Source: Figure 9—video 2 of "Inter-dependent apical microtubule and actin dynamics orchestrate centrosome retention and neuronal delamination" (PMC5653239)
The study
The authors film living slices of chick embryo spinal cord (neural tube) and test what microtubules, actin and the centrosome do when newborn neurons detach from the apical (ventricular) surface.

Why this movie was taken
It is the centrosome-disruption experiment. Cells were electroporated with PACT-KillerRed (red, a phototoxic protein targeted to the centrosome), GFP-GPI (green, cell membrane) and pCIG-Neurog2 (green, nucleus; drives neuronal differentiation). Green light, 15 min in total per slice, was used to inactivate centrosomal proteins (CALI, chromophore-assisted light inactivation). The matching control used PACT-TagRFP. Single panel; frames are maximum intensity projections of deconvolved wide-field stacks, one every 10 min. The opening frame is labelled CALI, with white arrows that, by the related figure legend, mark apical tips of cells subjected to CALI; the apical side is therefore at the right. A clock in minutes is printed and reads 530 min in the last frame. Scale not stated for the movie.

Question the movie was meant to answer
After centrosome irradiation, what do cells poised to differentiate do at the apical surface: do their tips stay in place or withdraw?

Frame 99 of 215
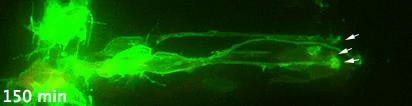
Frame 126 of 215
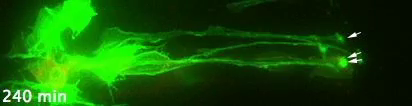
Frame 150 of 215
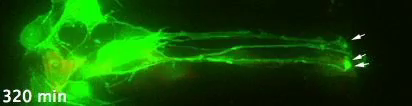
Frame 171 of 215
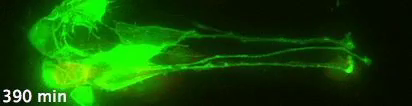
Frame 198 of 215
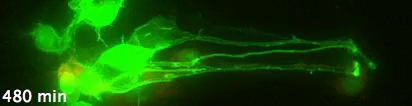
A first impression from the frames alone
The endfoot compacts, spreads and compacts again without releasing. Seen: the GFP-GPI-rich tip is a compact spot by 240 min. It is wedge-like by 320 min, a strip or cup along the surface at 340-480 min, and a compact wedge again at 530 min, with no basal retreat. Established: newborn neurons normally constrict the apical tip before abscission. Inference: the constriction machinery may start but fail to finish, so the irradiated cell cycles through reversible attempts. That would place the block after constriction begins. Membrane folding, rotation of the endfoot, or two overlapping tips sharing the patch could look the same.

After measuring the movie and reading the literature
Attached nerve-cell tip reshapes; constriction not shown
In one slice with damaged centrosomes, a bright membrane patch at the inner surface of the spinal cord stayed attached and went from a spot to a strip and back while its projected area barely changed, which does not show repeated constriction, and one control cell changed shape in a partly similar way before letting go.

The tests that would show failed constriction cannot be run here: there is no junction, actin or myosin marker and no en face view. The test that can be run came out against it. Projected area of the one patch in this one movie was 80±6 px when compact, 78±5 as a strip and 73±3 at the end, and summed signal did not rise. The patch was reshaped; it did not shrink, re-expand and shrink.

Newborn spinal neurons normally narrow the ventricular tip, pinch it off and withdraw. After centrosome damage, the first reader saw a tip compact, spread and compact again. The shape sequence is real: 10.5 x 9.6 px at 240 min, 19.8 x 5.9 at 360, 16.2 x 6.9 at 510 and 12.2 x 8.6 at 530. The last compaction rests on two time points and is partly a rotation. The patch never moved basally.

How many cells form the patch is open. For two: the authors put two arrows on it, and 15 of 18 strip-phase time points have two peaks, against 2 of 11 in the compact phase. Against two: separating tips should have raised area and signal, and did not; two feeding processes were found consistently at only 4 of 18 time points. I put one reshaping endfoot at about 48% and two tips at about 37%. Either is reshaping without demonstrated constriction.

The changes may not depend on centrosome damage. One PACT-TagRFP control cell lengthened, shortened, lengthened and shortened (9.5, 16.5, 10.6, 15.9, 9.1-9.9 px) before it abscised. The match is partial, because some lengthening ran along the process. One taxol cell changed form by eye. DMSO, nocodazole and ML-7 movies gave no secure measurement, and no second KillerRed movie of delamination exists in this set.

The paper reports retention (3/12 detached versus 15/25 controls) and prints the strip in Fig. 9C without comment. It reports constriction without release for taxol, 16/34 cells (Fig. 6C), so arrest after constriction begins is not a new idea. Related papers I opened describe lateral endfoot protrusions, apical area reduction in prospective neurons and fluctuating apical area before ingression in mouse epiblast. What is left as new is the shape history of a single patch. Its cause and any role of the centrosome are untested.

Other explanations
(1) Aborted, reversible acto-myosin constriction in one irradiated cell (first reader): about 7%. For: the source counts 16/34 taxol cells that constrict while release fails (Fig. 6C). Against: 0 of 1 patch with an area cycle, no sub-apical neck seen, and one control cell changes shape before successful release. The needed tests (junction ring, F-actin or myosin, en face area) cannot be run on this movie.
(2) Rotation or slice tilt alone: about 5%. For: orientation flips at 520-530; neighbours share slow up-down drift in the fixed-y kymograph. Against: in the crops neighbouring tips do not lengthen in step at 340 min.
(3) Saturation, bleaching or duplicate frames: about 3%. Few saturated pixels and a flat signal; duplicates were collapsed.

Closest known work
Nearest: PMC5653239 (source, opened in passages and figures). Same: attached tips after CALI; taxol cells that constrict but do not release. Differs: no shape time course after CALI. What is left as new is only a description of one patch's shape changes.
PMC8995095 (opened in passages): same tissue and lab; dynamic lateral endfoot protrusions, shorter and thinner in newborn neurons before delamination; no centrosome CALI.
PMC5945229 (opened in passages): chick prospective neurons reduce apical area, then N-cadherin; measured at fixed times, no centrosome damage.
PMC10171865 (opened in passages): mouse epiblast apical area fluctuates before pulsed, ratchet-like constriction; other tissue, ingression succeeds.
PMC7892903 (opened in passages): review, including centrosomal AKNA, whose loss impairs delamination.
PMC8460252 (abstract only): incomplete delamination in zebrafish progenitors.

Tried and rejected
My first draft favoured two tips at 60% and counted constant area as support. That was wrong: separation of overlapping tips predicts a rise in area and signal. A further test for two feeding processes was mostly negative (4 of 18 strip-phase time points at 3 or more of 6 distances; compact phase 4 of 11; before 220 min 9 of 12, where other profiles overlap), although the detector found at least three processes across the whole bundle 40 px basally in 18 of 18; those are wider apart, so unresolved close processes remain possible. Automatic tracking in DMSO, nocodazole, taxol and ML-7 movies merged the tip with its process or lost it and is not used. The drift correlation (0.85-0.88) is inflated because the neighbour window followed the patch. The 100-210 min part is not used for compaction because a large rounded profile overlaps earlier. The red channel follows the green peaks, so it is no centrosome marker there.

